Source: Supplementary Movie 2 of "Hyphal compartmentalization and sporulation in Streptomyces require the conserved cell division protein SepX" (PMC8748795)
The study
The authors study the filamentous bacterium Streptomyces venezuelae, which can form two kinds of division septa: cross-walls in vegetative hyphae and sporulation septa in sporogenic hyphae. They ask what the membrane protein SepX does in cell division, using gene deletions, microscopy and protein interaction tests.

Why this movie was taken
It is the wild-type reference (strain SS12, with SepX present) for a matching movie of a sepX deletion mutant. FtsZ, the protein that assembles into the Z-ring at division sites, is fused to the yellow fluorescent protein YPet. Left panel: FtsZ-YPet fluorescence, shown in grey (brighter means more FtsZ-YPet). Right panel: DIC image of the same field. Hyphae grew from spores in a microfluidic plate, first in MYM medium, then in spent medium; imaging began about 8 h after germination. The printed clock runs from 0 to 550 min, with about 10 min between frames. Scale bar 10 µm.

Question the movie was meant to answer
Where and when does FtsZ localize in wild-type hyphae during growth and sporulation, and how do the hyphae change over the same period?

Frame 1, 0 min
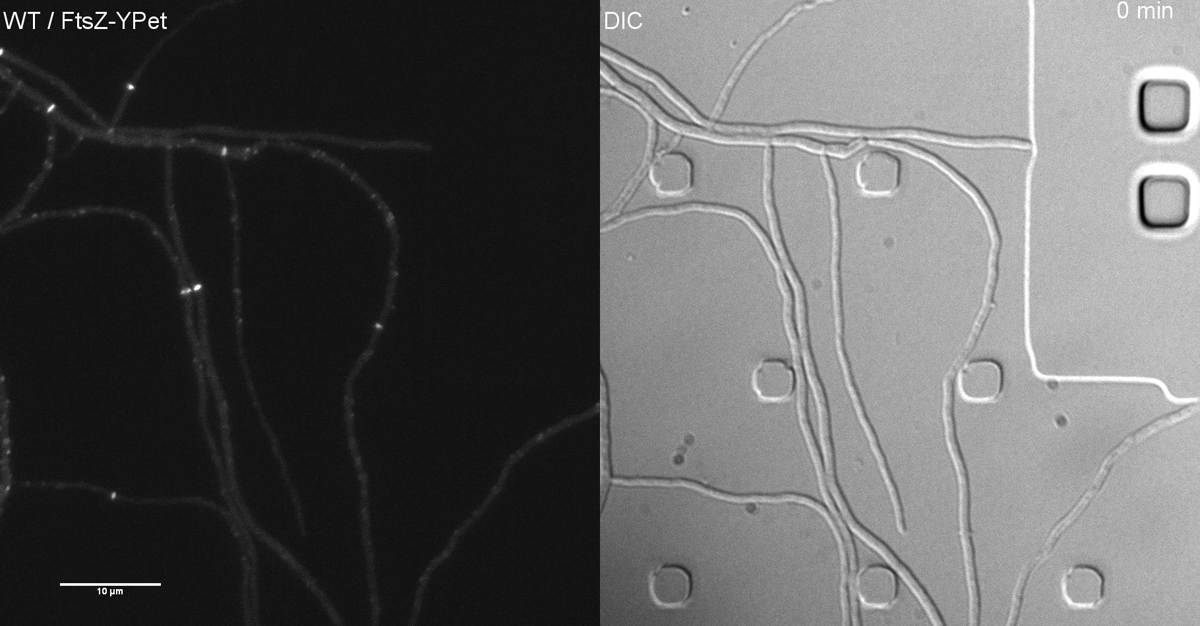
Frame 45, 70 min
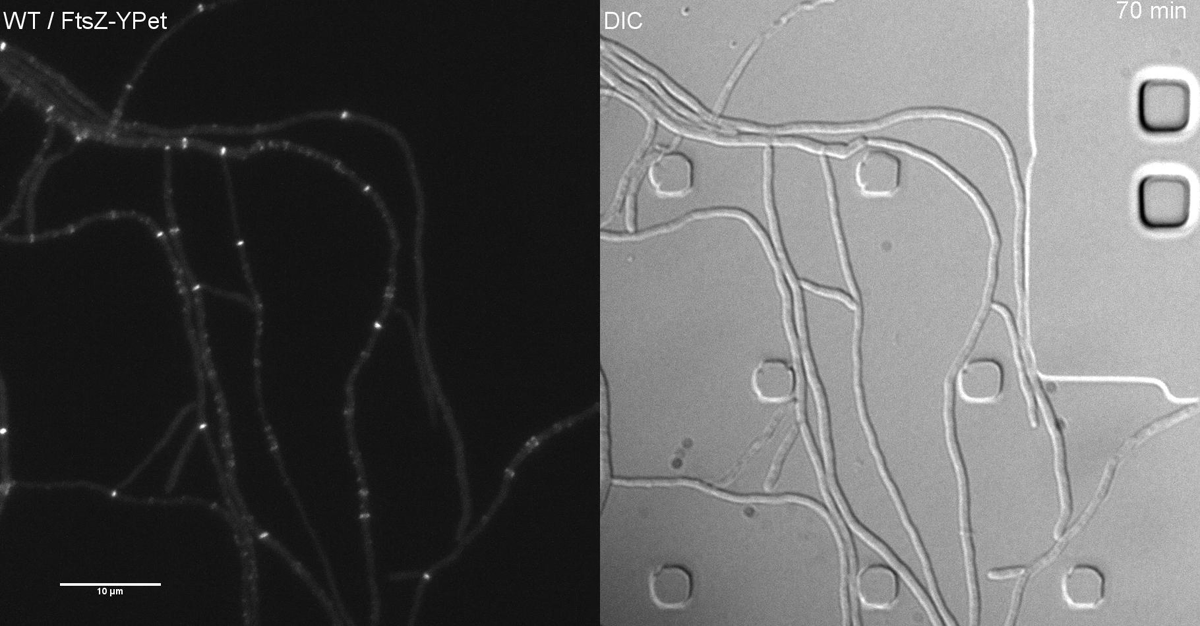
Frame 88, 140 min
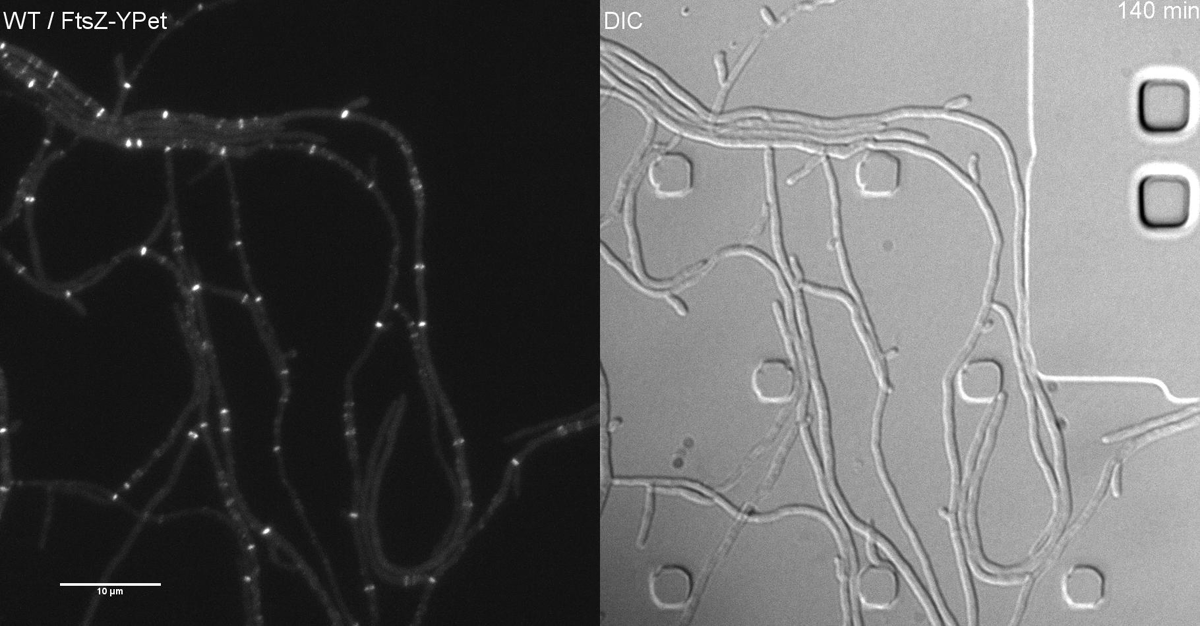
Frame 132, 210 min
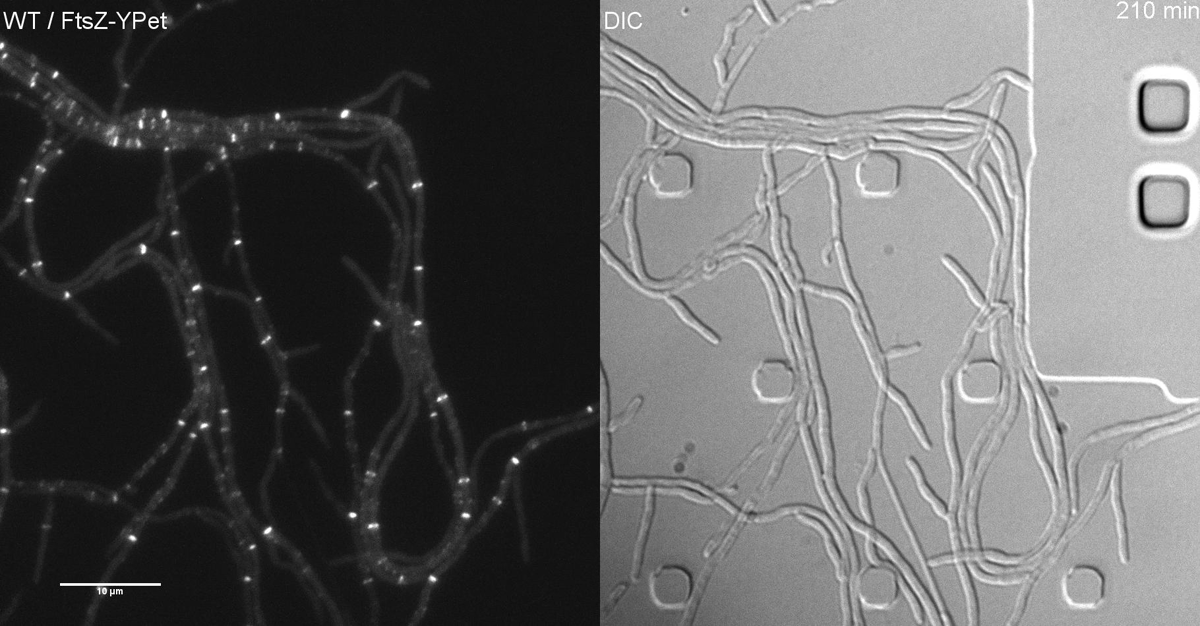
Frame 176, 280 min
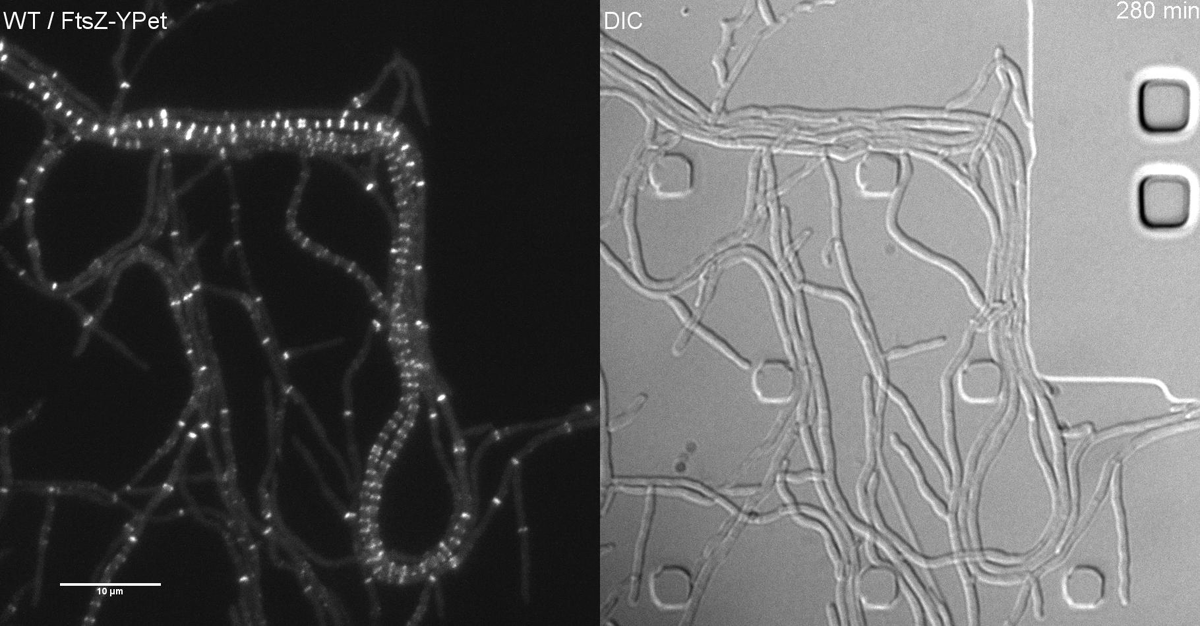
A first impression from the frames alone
Vegetative hyphae form short transient FtsZ mini-ladders that collapse to one or two rings, whereas sporogenic arrays keep most rungs. Frames show rows of several closely spaced foci, very roughly 0.5-1 µm apart, in vegetative segments. Within 10-20 min these resolve to one or two bright rings while the other foci disappear. In sporogenic hyphae similar foci sharpen into many rungs that all survive. Inference: both programmes may share one array-forming step and differ mainly in whether competition (coarsening) runs to a single winner or is stopped by extra FtsZ and ring stabilisers. Vegetative and sporulation division would then be two outcomes of one patterning process. The 10 min sampling leaves open whether foci merge, move or disassemble.

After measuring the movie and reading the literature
Faint division-protein spots sometimes precede one bright ring
In growing Streptomyces filaments a row of faint spots of the division protein FtsZ can be replaced within ten minutes by one bright ring, seen cleanly in one filament and as a weak tendency among the strongest new rings, whereas in two spore-forming filaments the spots filled in and evened out into a lasting ladder while total FtsZ signal rose.

The first reader saw short rows of FtsZ foci in growing Streptomyces hyphae collapse to one or two rings, and proposed that cross-walls and sporulation ladders are two outcomes of one patterning process. The proposal needs fast imaging and changes in FtsZ dose, which these movies cannot supply. The general collapse also failed its strictest test: the extra loss of foci around new rings has a frame-block interval that includes zero at every threshold tried.

One case is clean. In an isolated hypha, seven foci about 1.9 µm apart at 10 min are replaced at 20 min by one lasting ring and a remnant, with nearly unchanged summed signal. Drift, saturation and repeated frames do not explain it. Of the two bundle patches, one gives two lasting rings and the other gives shifting peaks; hyphae overlap in both. So one of three named sites is clean.

Across the field there is a weak tendency among the strongest rings. Of 40, 31 had at least two faint foci nearby in the preceding frame, and 17 of those lost at least half the focus signal, against 24% of controls. Weaker rings show nothing: 15 of 46 and 16 of 63 at the two lower thresholds. About half of new rings have left their site after 30 min, and loss of foci is no larger around rings that last.

Other movies do not settle it. The second wild-type movie shows 11 of 20 against 30% for its strongest rings but no robust extra loss; the sepX mutant shows a small loss at one threshold; the double mutant shows none. Hence no robust repeat in three movies, and no clean absence in the mutant.

In two sporogenic hyphae, arrays begin irregular, gain rungs (7 to 13 in one) and even out, while signal in that hypha triples in 30 min. Rungs are therefore added, not simply kept. The FtsZ rise is published.

What is seen is succession; competition, a limited pool and a shared array step are inference. Independent stabilisation of a ring amid flickering foci is about as likely. More FtsZ alone seems insufficient, by the authors' unpublished remark.

The paper's figures of this experiment, Fig. 4 and Supplementary Fig. 4, show sporogenic kymographs only; Fig. 1 is a single frame. I found no account of wild-type vegetative foci giving one ring. Foci preceding sporogenic rings are known, so this is a tentative vegetative case of a known kind; two likely earlier papers could not be opened.

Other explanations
(1) Foci flicker by themselves and a ring is stabilised independently. FOR: only 424 of 1428 faint foci persist one frame; 24% of controls lose half their neighbours; bootstrap includes zero. AGAINST: 17 of 31 at strong rings, and the clean case. About 0.4. (2) Moving FtsZ polymers, helices or migrating rings sampled too slowly. FOR: patch B peaks shift; the arc rings relocate; the authors describe migrating ring-like structures in mutants. About 0.15 as main cause, and compatible with either. (3) Overlapping hyphae: applies to the bundle patches and to field counts taken by radius, not to the isolated hypha. (4) Focus, bleaching or display scaling: under 0.05; established rings stay constant across the same frames. (5) Sporulation differs from the outset by more FtsZ and sporulation-only factors; sporogenic arrays add rungs, so simple retention is not what distinguishes them. About 0.6 against the unifying claim. Extra FtsZ alone seems insufficient: authors' unpublished overexpression remark in the review file.

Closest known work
Nearest opened: PMC4852455, S. venezuelae FtsZ-YPet time-lapse: dispersed signal rises more than threefold, then ladders of fixed rings. Same strain background and sporogenic half; differs in that the passages read do not describe vegetative foci. PMC2625393 (opened): S. coelicolor sporogenic patches and foci become a ladder; stills. PMC9823044 (opened): vegetative FtsZ accumulations that are not mature Z-rings, beside Z-rings; static. PMC7968930 (opened): WT sporogenic ladders, SepH. PMC8079713 (listing only): Z-ring condensation by treadmilling in B. subtilis. What is left as new: a time-resolved vegetative example of foci followed by one ring, and the weak tendency among strong rings. Grantcharova 2005 and Schlimpert 2017 were not available to me, so they could already hold it.

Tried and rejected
A check birth test: included the ring's own precursor; replaced by annuli. Plain before/after drop (p=0.004): partly regression to the mean, shrank with matched controls. Threshold scan: effect only in strong rings, and frame-block bootstrap includes zero. Movie 1 drop: p=0.14 and 0.10 unmatched, not robust matched. Movie 3 unmatched window mixed with ladders; rerun on the vegetative window. Conserved signal fails in the bundle patches. Foci loss as a predictor of ring stability: rejected. Ring at the centre of the central array (9.3 against 9.35 µm): one case, not claimed. No test here can separate merging, movement and disassembly; that needs 10-30 s imaging. Titrating FtsZ or removing stabilisers cannot be done from these movies.

